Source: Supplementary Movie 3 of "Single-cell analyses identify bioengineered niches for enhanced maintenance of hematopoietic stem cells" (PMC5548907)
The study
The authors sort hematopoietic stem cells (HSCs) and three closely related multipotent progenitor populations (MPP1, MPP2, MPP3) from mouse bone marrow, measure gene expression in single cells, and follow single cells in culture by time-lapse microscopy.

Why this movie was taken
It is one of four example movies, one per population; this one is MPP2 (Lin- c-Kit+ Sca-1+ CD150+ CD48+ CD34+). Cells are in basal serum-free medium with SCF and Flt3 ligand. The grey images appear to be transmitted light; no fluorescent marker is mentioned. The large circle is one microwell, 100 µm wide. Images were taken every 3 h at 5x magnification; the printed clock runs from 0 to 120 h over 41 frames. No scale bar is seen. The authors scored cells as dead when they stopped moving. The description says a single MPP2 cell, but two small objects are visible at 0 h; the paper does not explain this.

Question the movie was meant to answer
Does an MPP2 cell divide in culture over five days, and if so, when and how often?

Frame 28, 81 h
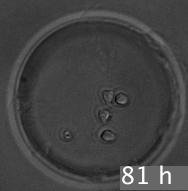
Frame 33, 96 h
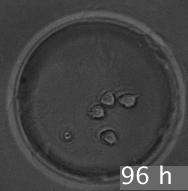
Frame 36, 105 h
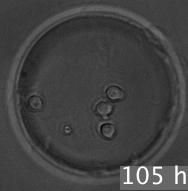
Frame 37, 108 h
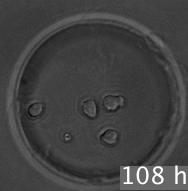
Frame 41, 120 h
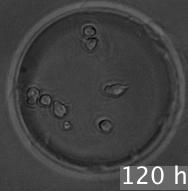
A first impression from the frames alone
Newborn daughters from two separate mothers gather at the isolated wall cell within about 6 h. Seen: at 114 h the wall cell is alone and the three new sister pairs are far from it. At 120 h a row of cells extends inward from its position, while only one cell remains at each of the lower and central sites. The earlier note, using 117 h, has a lower-site daughter crossing about 35-40 µm first. Inference: two independent newborn cells reaching the same small wall region suggests attraction by the wall cell, following of a path used at 99-102 h, or capture by the wall. The approach passes near the dead remnant, so a remnant cue is another option. Identities are inferred across 3 h gaps, and one cluster can arise by chance.

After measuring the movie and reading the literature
Newborn progenitor cells join a lone wall cell
In one tiny well, a lone blood progenitor at the wall had three or more cells in a row at its spot six hours later, probably after one or two newborn relatives walked there, but a single event filmed every three hours cannot tell attraction from chance meeting.

First the limits. This is one event in one well, imaged every 3 h, and the test that would decide attraction, dense tracking towards occupied and empty wall positions, cannot be run.

At 114 h one cell of the MPP2 clone rests alone at the left wall, and three mothers elsewhere have just become sister pairs. At 117 h one lower daughter has gone and a spread cell lies beside the wall cell. At 120 h a row reaches inward from the wall, and the centre and lower sites each hold one body. The dead remnant stays fixed after drift correction, so flow is unlikely.

Of six newborn daughters, one arrival is firm, because the wall cell was still single at 117 h. A second is probable: the remaining central body has one cell's area (164 px2). But the row's round cell is newborn-sized and the wall body two-lobed, so the wall cell may have divided, and the row may hold three or four cells. At least four daughters stayed away. Identities are inferred.

The evidence on attraction is mixed. Five steps in the last day exceed 20 px; 2 of 5 ended beside another cell, both in this event, and 3 of 5 ended farther from all cells, one after the same 37-42 µm. Against chance, random walks give two arrivals at this cell in only 0.03-0.5% of runs, or 0.7-1.7% with the observed jump lengths; any three-family group arises in 0.4-5%. Because the event was picked after viewing, these odds say uncommon, not significant.

Other movies show no clear pull. MPP1 spacing and contact match a shuffled null, and late MPP3 cells are farther apart than the null, though early MPP3 cells are borderline closer. A simulated control shows the MPP1 test would catch a tenfold contact preference but usually miss a twofold one. The HSC movie has too few cells.

The source paper measures division; the passages read do not mention gathering, nor do Figs 2, 3, 5 or Supplementary Figs 2 and 7 plot position. Its Fig. 2a panel marked 120 h shows the movie's 114 h layout. The nearest paper opened explains meetings of immune cells in microwells by persistent random walking; what is left as new is one possible example in clonal progenitors.

Best reading, about 65%: motile sisters met by undirected walking where one had paused. A recruiting or retaining cue stays at about 20% and is untested.

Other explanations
1) Wall-cell cue or contact retention, about 20%. For: the two long steps after division both end in touch with its group; low simulated odds. Against: one event; at least 4 of 6 newborn daughters did not come; the wall cell sat unvisited at 102-114 h; no excess contact in movie 2; late movie 4 cells are farther apart than the null (22.5 against 20.7, and 22.2 against 19.0), though early movie 4 is borderline closer (23.6 against 27.8, 95% 23.7-32.2). 2) Wall cell divided and only one cell came, the missing central cell overlapping, out of focus or hidden, about 10%. For: newborn-sized round body, two-lobed wall body. Against: single-sized central body (164 px2) and an elongated body too large for a newborn wall daughter. A division plus two arrivals also fits. 3) Left-wall topography, old track or dead remnant as cue, about 5%. For: an earlier cell took the same way at 96-102 h, and the last arrival ended 18 px from the remnant. Against: no visit to the remnant seen at 111 or 114 h; not testable here. 4) Flow or stage shift: rejected, as the remnant and resting cells stay in register with the well.

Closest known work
Nearest, PMC2980494 (opened, passages): immune cells in microwells modelled as persistent random walkers; about 70% of encounters predicted in under 1 h in 57 µm wells, close to the 65% conjugates observed. Same: confinement alone gives meetings. Differs: NK and target cells, faster, unrelated. Left as new: only one possible example of newborn clonal MPP2 daughters leaving their sisters and meeting at a lone relative. PMC9519589 (opened, passages): clonal human megakaryocytic-erythroid progenitors tracked every 10 min, velocity and directionality; differs: semisolid medium, no attraction test in the passages read. PMC4649139 (opened, passages): HSC and progenitor motility in vivo with random and directed phases; differs: in bone, not relatives meeting. PMC3945532 (not opened; abstract): NK migration and contact in microwells. My searches (21-23, 27-29, 31-33) found no paper on this event.

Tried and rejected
Automatic segmentation of the 120 h row merged with the wall band; dark-rim outlines used instead, whose lobed-body area depends on the start point (181 or 183 px2). A first simulation gave no output; a smaller one ran. Flow rejected by the fixed remnant. The figure's count of 7 was first taken as evidence on the row, then rejected because the panel matches 114 h. Attraction as a general rule of this clone's long moves: not supported, 3 of 5 ended away from cells. Spacing null in movie 2: a simulated positive control shows it is sensitive only to strong preference. Movie 2 positions were hand-marked and movie 4 peaks automatic with a few misplaced, with approximate size exclusion and no power test.

